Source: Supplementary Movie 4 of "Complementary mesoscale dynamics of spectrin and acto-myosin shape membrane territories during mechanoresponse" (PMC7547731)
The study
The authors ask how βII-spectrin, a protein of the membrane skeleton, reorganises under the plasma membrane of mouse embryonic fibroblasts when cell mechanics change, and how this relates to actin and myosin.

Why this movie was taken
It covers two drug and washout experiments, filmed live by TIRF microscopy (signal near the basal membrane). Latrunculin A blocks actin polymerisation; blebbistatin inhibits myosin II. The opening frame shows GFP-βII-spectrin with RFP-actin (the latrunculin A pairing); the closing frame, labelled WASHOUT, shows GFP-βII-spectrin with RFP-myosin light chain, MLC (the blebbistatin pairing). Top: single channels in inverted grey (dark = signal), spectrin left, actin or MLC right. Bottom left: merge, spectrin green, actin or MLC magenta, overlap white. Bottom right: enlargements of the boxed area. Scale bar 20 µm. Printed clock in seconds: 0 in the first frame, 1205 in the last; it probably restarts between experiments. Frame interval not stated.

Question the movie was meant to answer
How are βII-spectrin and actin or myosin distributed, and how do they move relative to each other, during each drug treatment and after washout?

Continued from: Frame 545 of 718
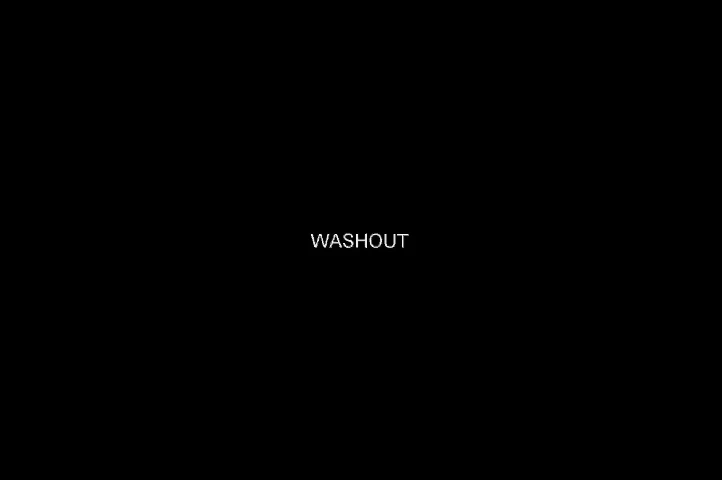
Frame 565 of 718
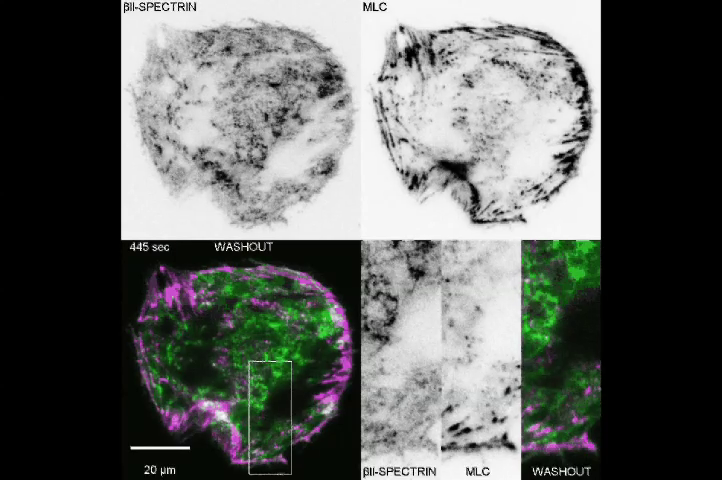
The second fibroblast is in the first moments of recovery, and its condensed spectrin has loosened before its contractile system is clearly rebuilt. The clock reads 445 s against 410 s in the last drug-treated view, so washout has lasted at most about 35 s. βII-spectrin at the right margin and at the lower tip of the central dome is now about 25–28% dimmer and more mottled, against about 15% for the whole cell. Releasing a condensed cortex would do this, though a focus shift during medium exchange could share the blame. Spectrin still borders an empty gap and remains thin on the left.

Myosin has not dispersed in step. MLC stays in short oblique rods in the lower lobe and scattered puncta centrally, and the dense mass above the notch does not dim. A beaded MLC band lines the lower lobe's edge; it could be early reassembly or a surviving bundle. A thin straight MLC cable beneath the upper margin, already present before the drug, still stands, with a pale spectrin lane just inside rather than directly under it. Spectrin overlaps MLC at the notch mass and parts of the right margin, so strict exclusion does not hold.

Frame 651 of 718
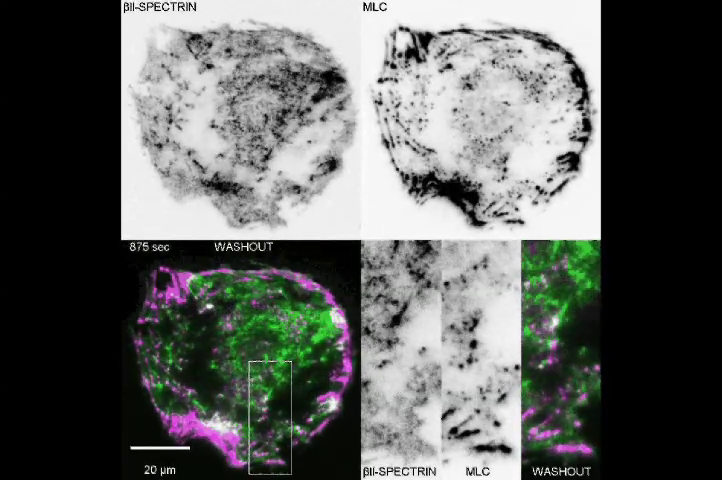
Washout probably lets myosin II reassemble, and the fibroblast rebuilds discrete myosin clusters and marginal arrays rather than cables across its centre. Within about 70 s of the last view, MLC puncta appear in the boxed cortex. They then line up in short rows, while beaded strings become clearer through the left flank. The dense MLC mass gains about 60% in signal, most of it by 665 s, and the notch beneath it fills outward, so that edge re-spread while myosin accumulated there. The lower-lobe edge band instead shortens to a rod, arguing against early reassembly there. The thin cable beneath the upper margin fades by about 725 s, yet the pale spectrin lane beside it stays, so the lane does not depend on the cable.

βII-spectrin rises by about 40% in the notch mass, concentrated on its inner part, which leaves a myosin-only outer rim. From about 725 s it also re-condenses in the central dome, along the gap and at the right margin, while thinning in the lower lobe, whose right edge retracts. Overlap with MLC grows slightly rather than giving way to separate territories (r about 0.26 to 0.32). Renewed tension probably gathers spectrin, though membrane height could contribute.

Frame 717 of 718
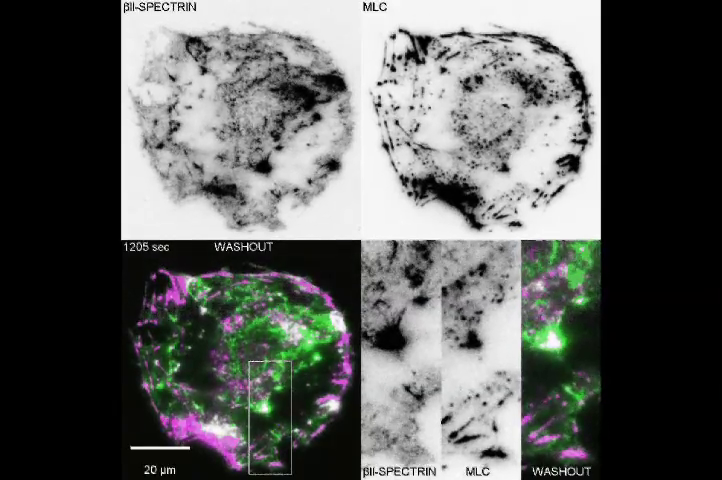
Recovering myosin II now appears to gather the central cortex and carry the spectrin meshwork with it. In the boxed region, the loose row of MLC puncta compacts, mostly by about 1045 s, into one cluster at the dome's lower tip. βII-spectrin condenses there over the same period, then changes little, forming a dense node that extends beyond the MLC core. The cortex between node and lower lobe empties, and the dome's border curves inward between this node and a second spectrin focus, as expected of cortex pulled taut between pinned points. The strand joining the foci later thins. Cortical folding or membrane lifting could contribute.

MLC clusters also multiply around the dome beside the thickening spectrin ridge, while the lower lobe keeps short MLC rods in spectrin-poor lanes. Spectrin thus co-accumulates with myosin in contracting nodes but largely separates from aligned bundles. That favours coupling through a connected cortex over strict exclusion. By 1205 s, no cables span the centre, so exclusion by long, tensed stress fibres remains untested.

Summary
These fibroblasts carry a βII-spectrin membrane meshwork alongside contractile actin-myosin bundles, in partly separate zones. In the first cell, latrunculin A stripped actin from the lobe rims within about 72 s (456 s) while stress fibres stood, then dismantled most of them by 972 s. The last long bundle was severed at 1068–1092 s. Spectrin persisted as a mottled sheet over the former cable array and gathered in the corner lobes, while stuck corners held the cell's span. After washout, actin returned as foci (1620 s) that linked into a network (about 1750 s). The cortex then contracted, probably through myosin, and spectrin condensed with it until 2244 s; long stress fibres did not return.

In the second cell, the myosin arrays looked intact at 30 s of the restarted clock. Under blebbistatin, the lower bundles broke into short rods from about 160 to 410 s, while spectrin and MLC condensed together at the right margin and lower notch. Spectrin loosened within 35 s of washout, then re-condensed as MLC clusters multiplied. By about 1045 s, one cluster had compacted into a node together with spectrin, and it persisted to 1205 s.

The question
The movie answers partly. Spectrin is only slightly depleted along actin cables (about 7%, frame 35) and lies mainly inside the marginal MLC bundles, with no overall correlation (frame 467). Under latrunculin, spectrin outlasts the cables and evens out over their former territory (frame 263); after washout, it withdraws with the contracting cortex (frame 407). Under blebbistatin, MLC fragments while spectrin becomes ridged rather than uniform, and the two begin to overlap (frame 543). After washout, overlap rises further, to r about 0.45 (frame 717), though short MLC rods remain in spectrin-poor lanes. Other work likewise reports rising spectrin–MLC correlation during blebbistatin washout (PMC11231315).

Relative movement fits coupling through connected cortex better than strict exclusion. Mechanism is unresolved: each drug has one cell, no force was measured, membrane height is uncontrolled, and central cables never re-formed.

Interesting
1. Spectrin may couple to connected actin networks more strongly than to isolated cables. The sheet was not dragged when the last bundle broke at about 1080 s, although a streak along it faded within some three minutes; during washout, spectrin withdrew with the whole cortex. Moderate confidence. Test by cutting single cables or the network with a laser while tracking spectrin, actin and myosin together, and by adding a myosin inhibitor during latrunculin washout.

2. Spectrin-rich streaks and corner patches stayed behind for over 1,200 s after the surrounding cortex retracted. They may be membrane held by adhesions. High confidence in their persistence, low in the cause. Test with paxillin and membrane markers, interference reflection, and integrin-blocking antibodies.

3. Spectrin condensed under blebbistatin, and the boxed gap lost its MLC stripes without refilling, whereas hours of blebbistatin disperse spectrin clusters in other fibroblasts (PMC11231315). This could reflect residual contraction, drug photoinactivation (PMC4886532), passive collapse or lifted membrane. Moderate confidence in the pattern, low in the cause. Test with vehicle controls, a photostable blebbistatin derivative, traction measurements and a TIRF membrane marker.

